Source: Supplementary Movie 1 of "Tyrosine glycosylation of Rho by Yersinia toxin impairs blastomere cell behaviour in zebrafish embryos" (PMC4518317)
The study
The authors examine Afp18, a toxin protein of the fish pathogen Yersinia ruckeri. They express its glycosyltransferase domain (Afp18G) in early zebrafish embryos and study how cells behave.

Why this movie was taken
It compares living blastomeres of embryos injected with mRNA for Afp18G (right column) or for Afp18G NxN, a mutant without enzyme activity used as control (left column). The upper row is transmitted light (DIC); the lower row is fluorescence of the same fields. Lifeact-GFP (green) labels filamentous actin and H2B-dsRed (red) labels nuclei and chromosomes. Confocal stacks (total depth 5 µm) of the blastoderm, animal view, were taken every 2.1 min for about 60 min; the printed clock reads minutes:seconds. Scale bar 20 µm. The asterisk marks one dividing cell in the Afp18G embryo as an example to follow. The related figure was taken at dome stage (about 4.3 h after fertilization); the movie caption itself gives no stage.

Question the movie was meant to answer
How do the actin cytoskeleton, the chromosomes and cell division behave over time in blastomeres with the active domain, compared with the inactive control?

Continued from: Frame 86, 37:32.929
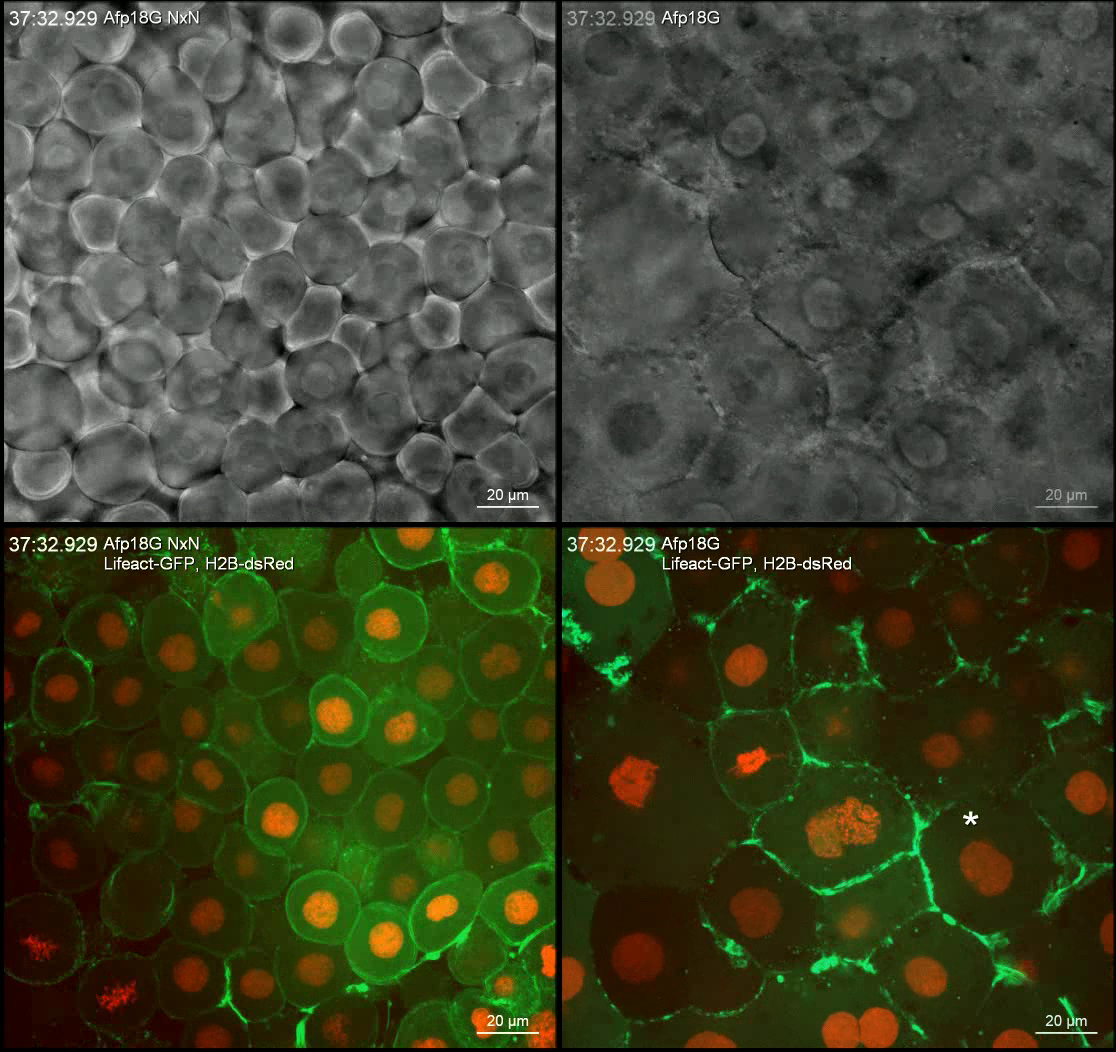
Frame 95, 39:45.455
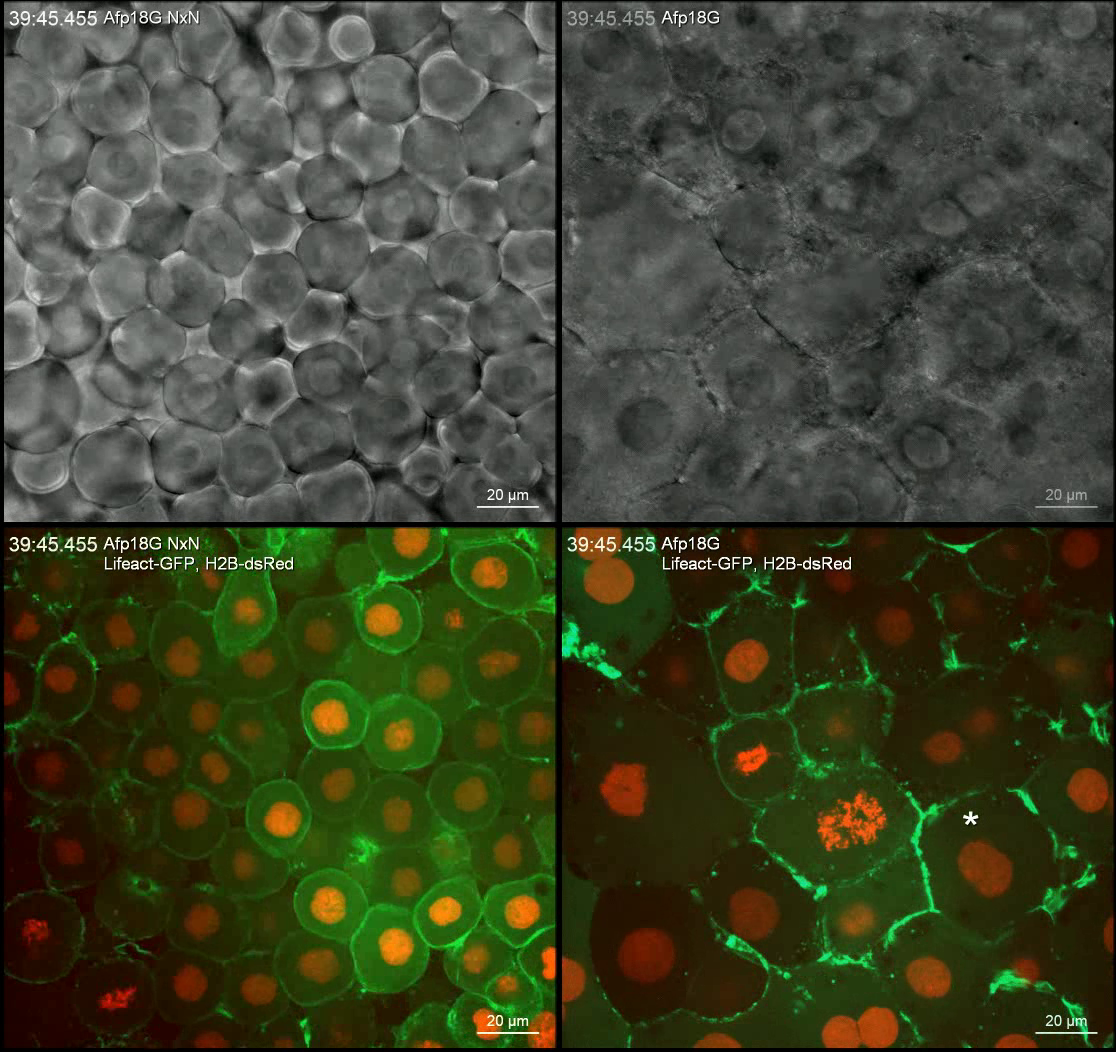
The central binucleate Afp18G cell commits fully to mitosis. At 37:32 one of its nuclei was still smoother than the other; now both have resolved into individual condensed chromosomes in one shared field, and the nuclear outline has disappeared in DIC, so the envelopes have probably broken down. Two genomes must now be aligned in one cytoplasm, as happened in the left-flank cell.

As this happens, the thick actin along the cell's lower edge thins to a weak, broken line, while the cable beside the asterisked cell persists. Actin there is therefore remodelled border by border, without forming an even mitotic cortex around this cell so far.

The left-flank cell is re-forming a single nucleus: its chromatin is smooth, fainter and slightly larger, with no sets having separated in view. Its upper-right neighbour still keeps an unseparated plate inside a round actin rim. The asterisked nucleus is unchanged.

In the control, one of the two lower-left mitotic cells has gathered scattered chromosomes into a bar-like plate, so congression there takes minutes.

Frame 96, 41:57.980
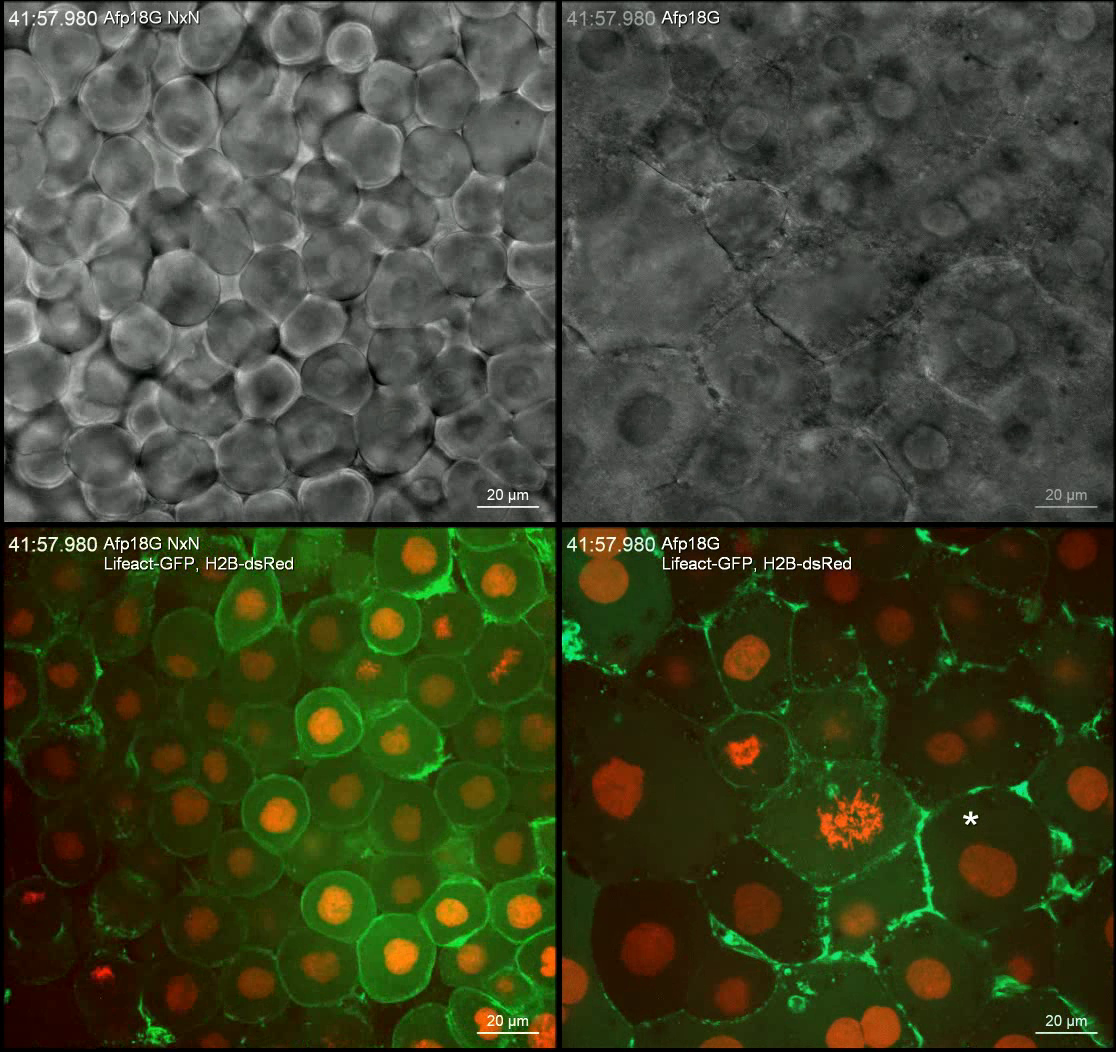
The central Afp18G cell is pooling its two genomes into one mitotic figure. The broad field of condensed chromosomes has become a single rosette with arms radiating outward, though it covers only slightly less area, probably because a shared or fused spindle array is pulling on both sets, as I inferred for the left-flank cell. Actin around it is now a finer, dotted rim, still without an equatorial band. The neighbour to its upper left keeps its unseparated plate. The left-flank cell's single nucleus swells further, about 28 minutes after envelope breakdown, so both its genomes now probably share one envelope. The asterisked cell remains unpartitioned, its nucleus now a smoother oval, through lobe fusion or rotation.

Control cells move faster. An elongated nucleus in a large upper-right cell resolves into a loose chromosome bar within this interval, and the lower-left pair compacts its chromosomes into small bars, either edge-on plates or single anaphase sets. An interphase control cell also builds a ragged actin-rich ruffle on one side, showing that its cortex can polarize actin locally, probably as a protrusion.

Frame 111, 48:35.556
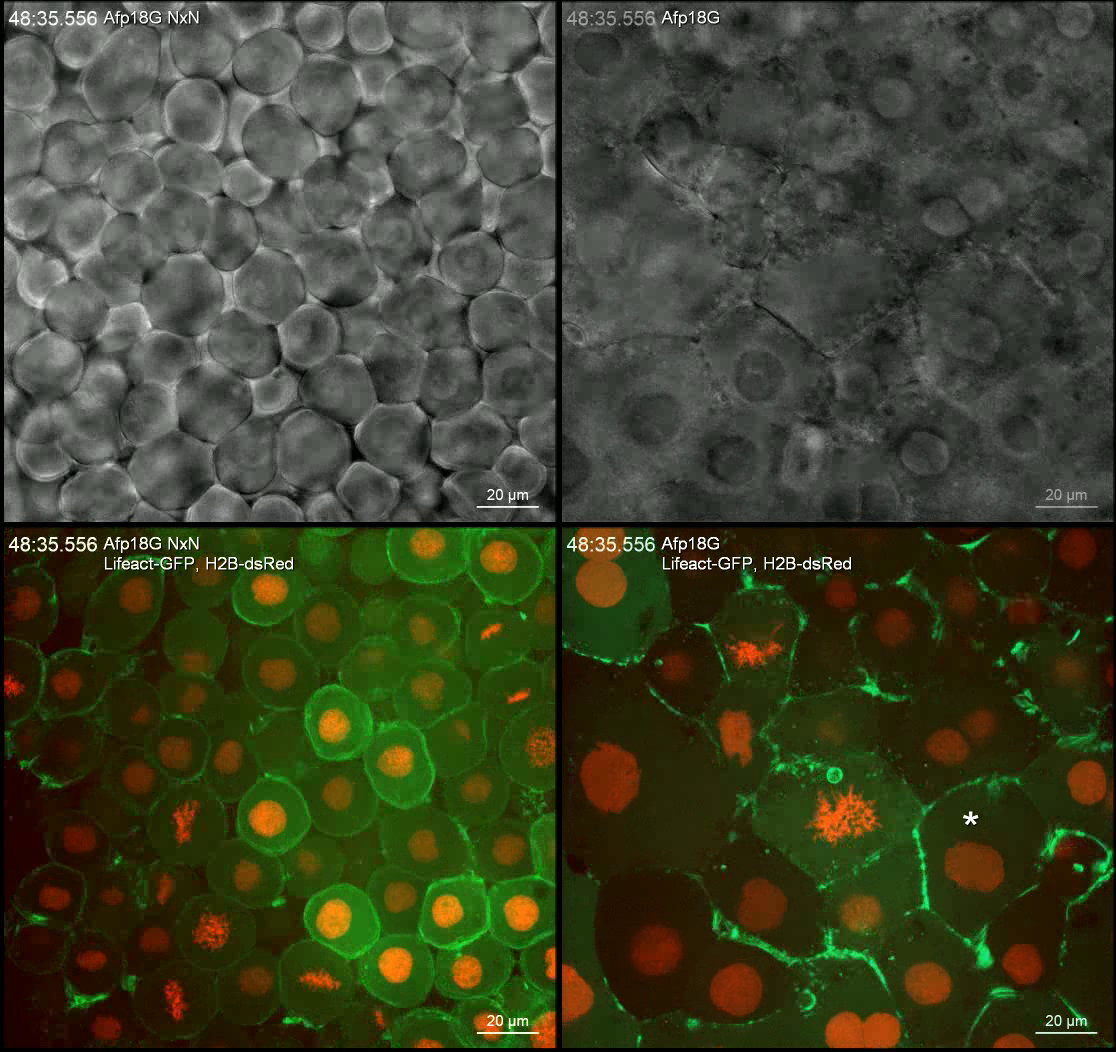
The active domain lets cells leave mitosis without visibly dividing. The rounded Afp18G cell beside the left-flank one gives up its plate: its edges blur by 44:10, and by 48:35 one smoother, elongated chromatin body sits in a flattened cell with no partition. About 22 minutes after condensing its chromosomes it probably slipped out of mitosis, though one anaphase set could lie outside the imaged depth. The left-flank cell's single nucleus goes on swelling and is now about 20 µm across. The cell above condenses its chromosomes and reaches a loose plate with protruding arms. The central pooled figure shows no anaphase, and the asterisked cell stays undivided.

The control sets the pace: the upper-right loose bar is a plate at 44:10, two sets about 10 µm apart at 46:23 and 24 µm apart at 48:35, in what look like two bodies in DIC. Several lower-left control cells enter mitosis, and one goes from early condensation to a plate in about four minutes.

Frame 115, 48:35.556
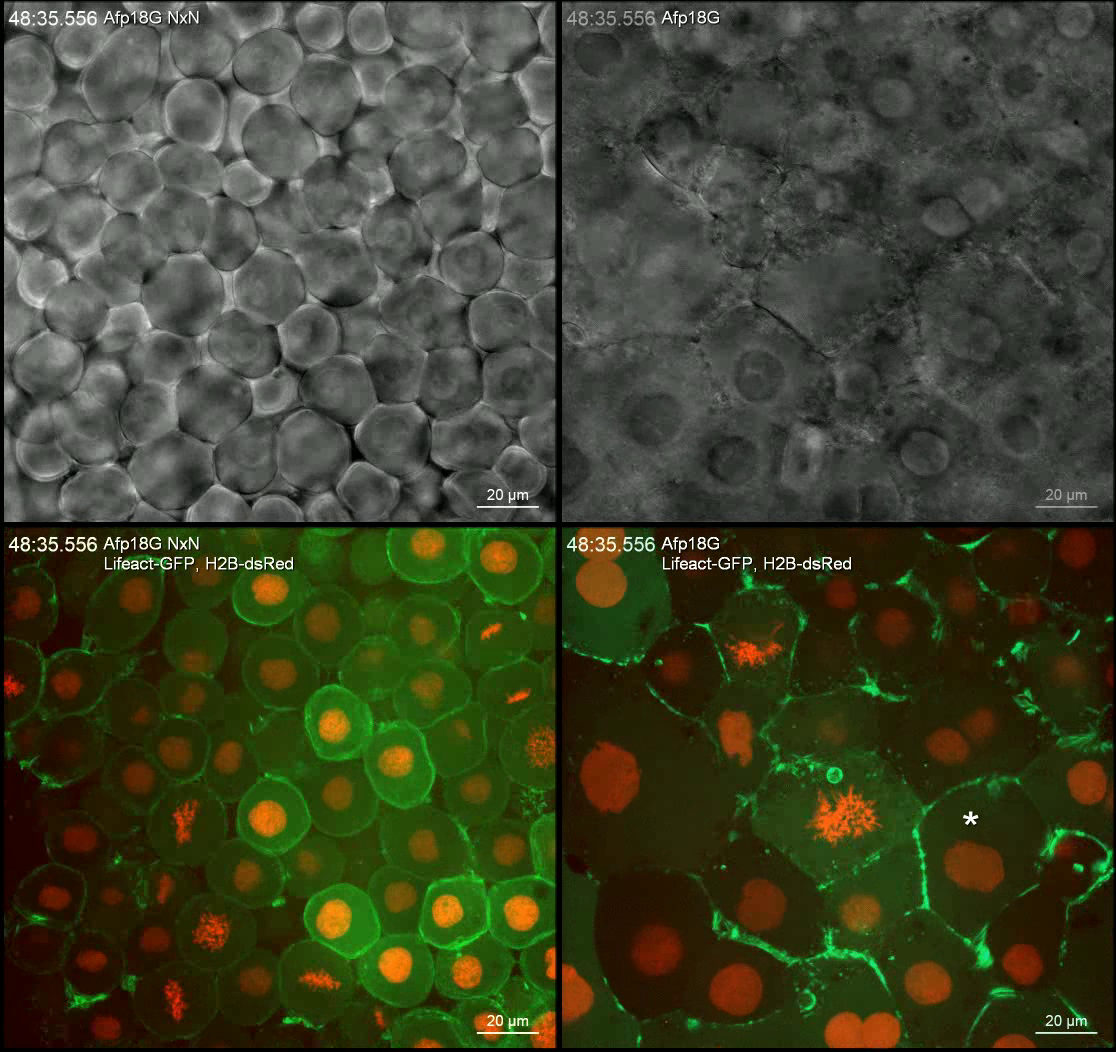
The blastomeres have not advanced: the clock still reads 48:35, and every chromosome figure, nucleus and actin border is unchanged. The central Afp18G cell's pooled chromosomes and the control plates therefore add nothing about mitotic delay.

The held moment does show what the Afp18G embryo has accumulated. Its interphase nuclei are typically about 13 µm across, and several reach 15 to 20 µm, including the asterisked cell's nucleus and the left-flank one, against about 10 µm in controls; they also sit in much larger cells. In frog embryos, nuclei scale with cell size (PMC10260010), so chromosome cycles without cleavage probably explain both, although DNA content is not measured here and flattening could add to the apparent width. The touching pair at the lower margin lacks an actin border and arose after a mitosis, which fits failed cytokinesis. The two nuclei above the asterisked cell have a different history: an actin border lay between them until it faded at 17:40 to 19:52, and they have since moved from about 23 to 13 µm apart. That suggests merged cytoplasm, by furrow regression or fusion, although membrane is not labelled. The central cell also holds an actin ring about 6 µm across, too small and too far off its chromosomes to be a contractile ring; it is perhaps an actin-coated vesicle or a surface bleb.

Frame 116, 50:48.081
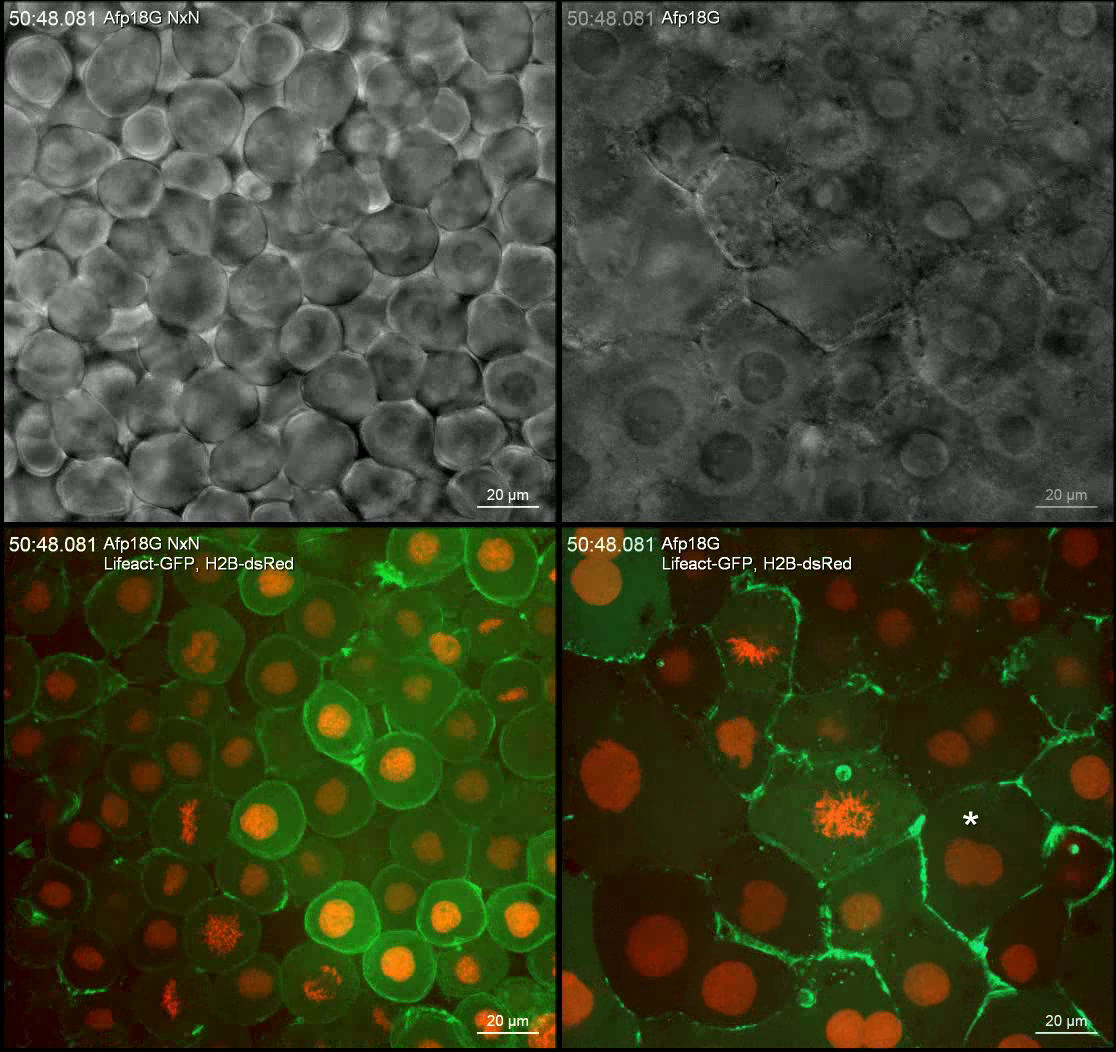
The central Afp18G cell is still trying to align its pooled genomes. Its chromosomes draw into a slightly denser cluster, but arms still project and no sets separate, about 11 minutes after envelope breakdown. The mitotic cell at the upper left goes further, drawing its loose chromosomes into a tighter plate, so congression works there.

The asterisked nucleus again shows two lobes with a notch between them, so its smooth oval at 41:57 to 48:35 was probably a rotated view rather than lobe fusion. It remains in one unpartitioned cell. Below the central cell, Lifeact-GFP now marks a line between two interphase nuclei. With no recent anaphase seen there, actin has more likely accumulated on an existing border than built a cleavage furrow.

The separated control sets stay about 23 µm apart, now slightly broader, in distinct actin-outlined cells, which fits completed cleavage and early nuclear reassembly. A lower-left control cell straightens its plate, and another builds a local actin tuft, probably a protrusion.

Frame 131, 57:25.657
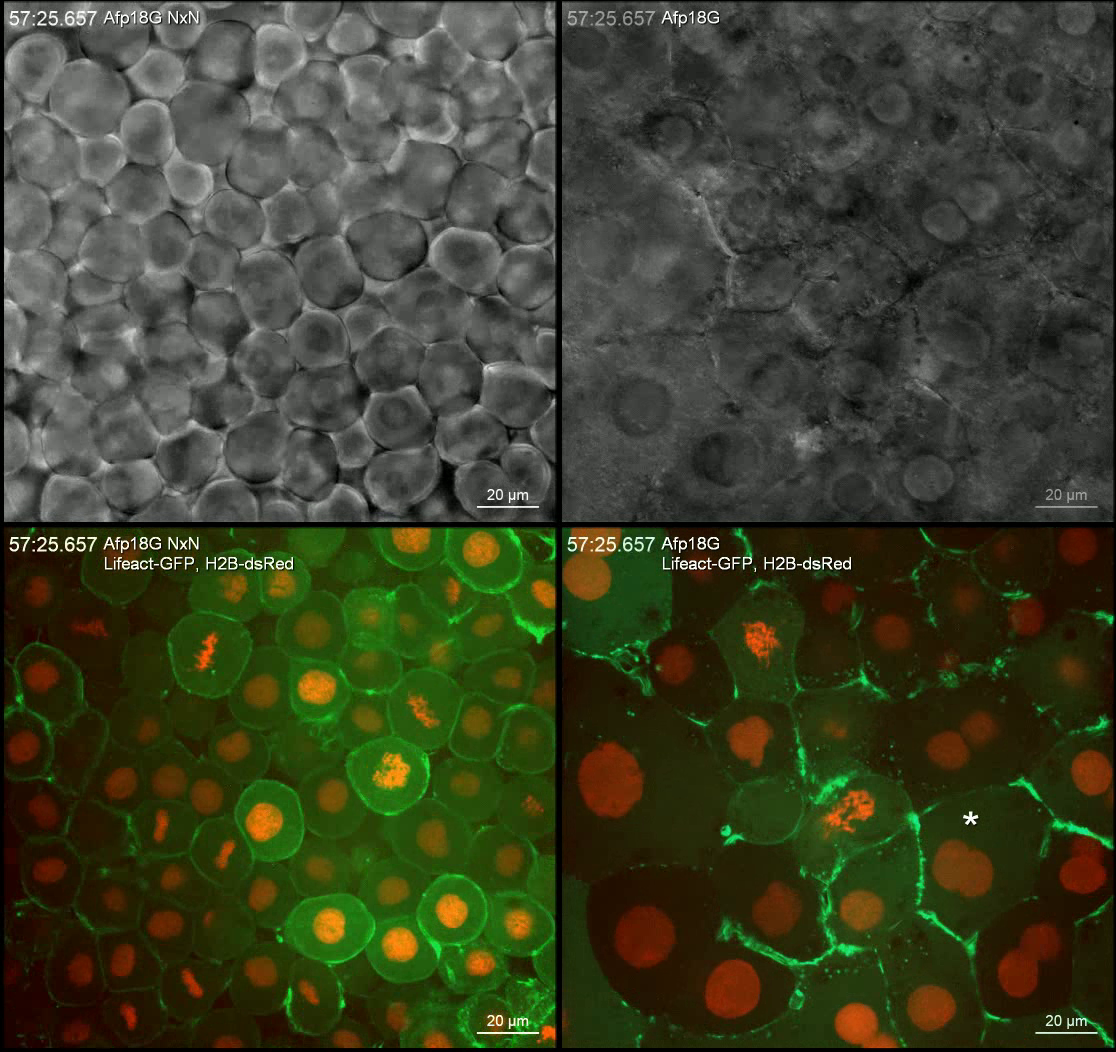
The central Afp18G cell has started to furrow, but not yet between two separated genomes. At 53:00 its body extends into a chromatin-free left arm, and by 55:13 its pooled chromosomes form a broad figure with actin patches on both sides. Two minutes later that arm is a rounded, actin-outlined lobe about 22 µm across, with thick actin between it and the chromosomes. As the lobe lies within the cell's earlier outline, it was probably pinched off rather than a neighbour rising into focus. DIC adds a second contour, setting off a further body below the chromosomes, so the cortex may be cleaving in more than one place, as extra spindle poles in a binucleate cell could cause. The chromosomes are irregular and still unseparated, about 18 minutes after envelope breakdown. The upper-left cell also keeps an undivided figure.

The asterisked nucleus shows two clear lobes with no partition. A second nucleus appears against one in the cell below it, probably moving into focus.

In the control, the lower-left plate splits by 53:00 and its sets lie about 23 µm apart in separate cells; another cell goes from condensing chromatin to a plate in about two minutes.

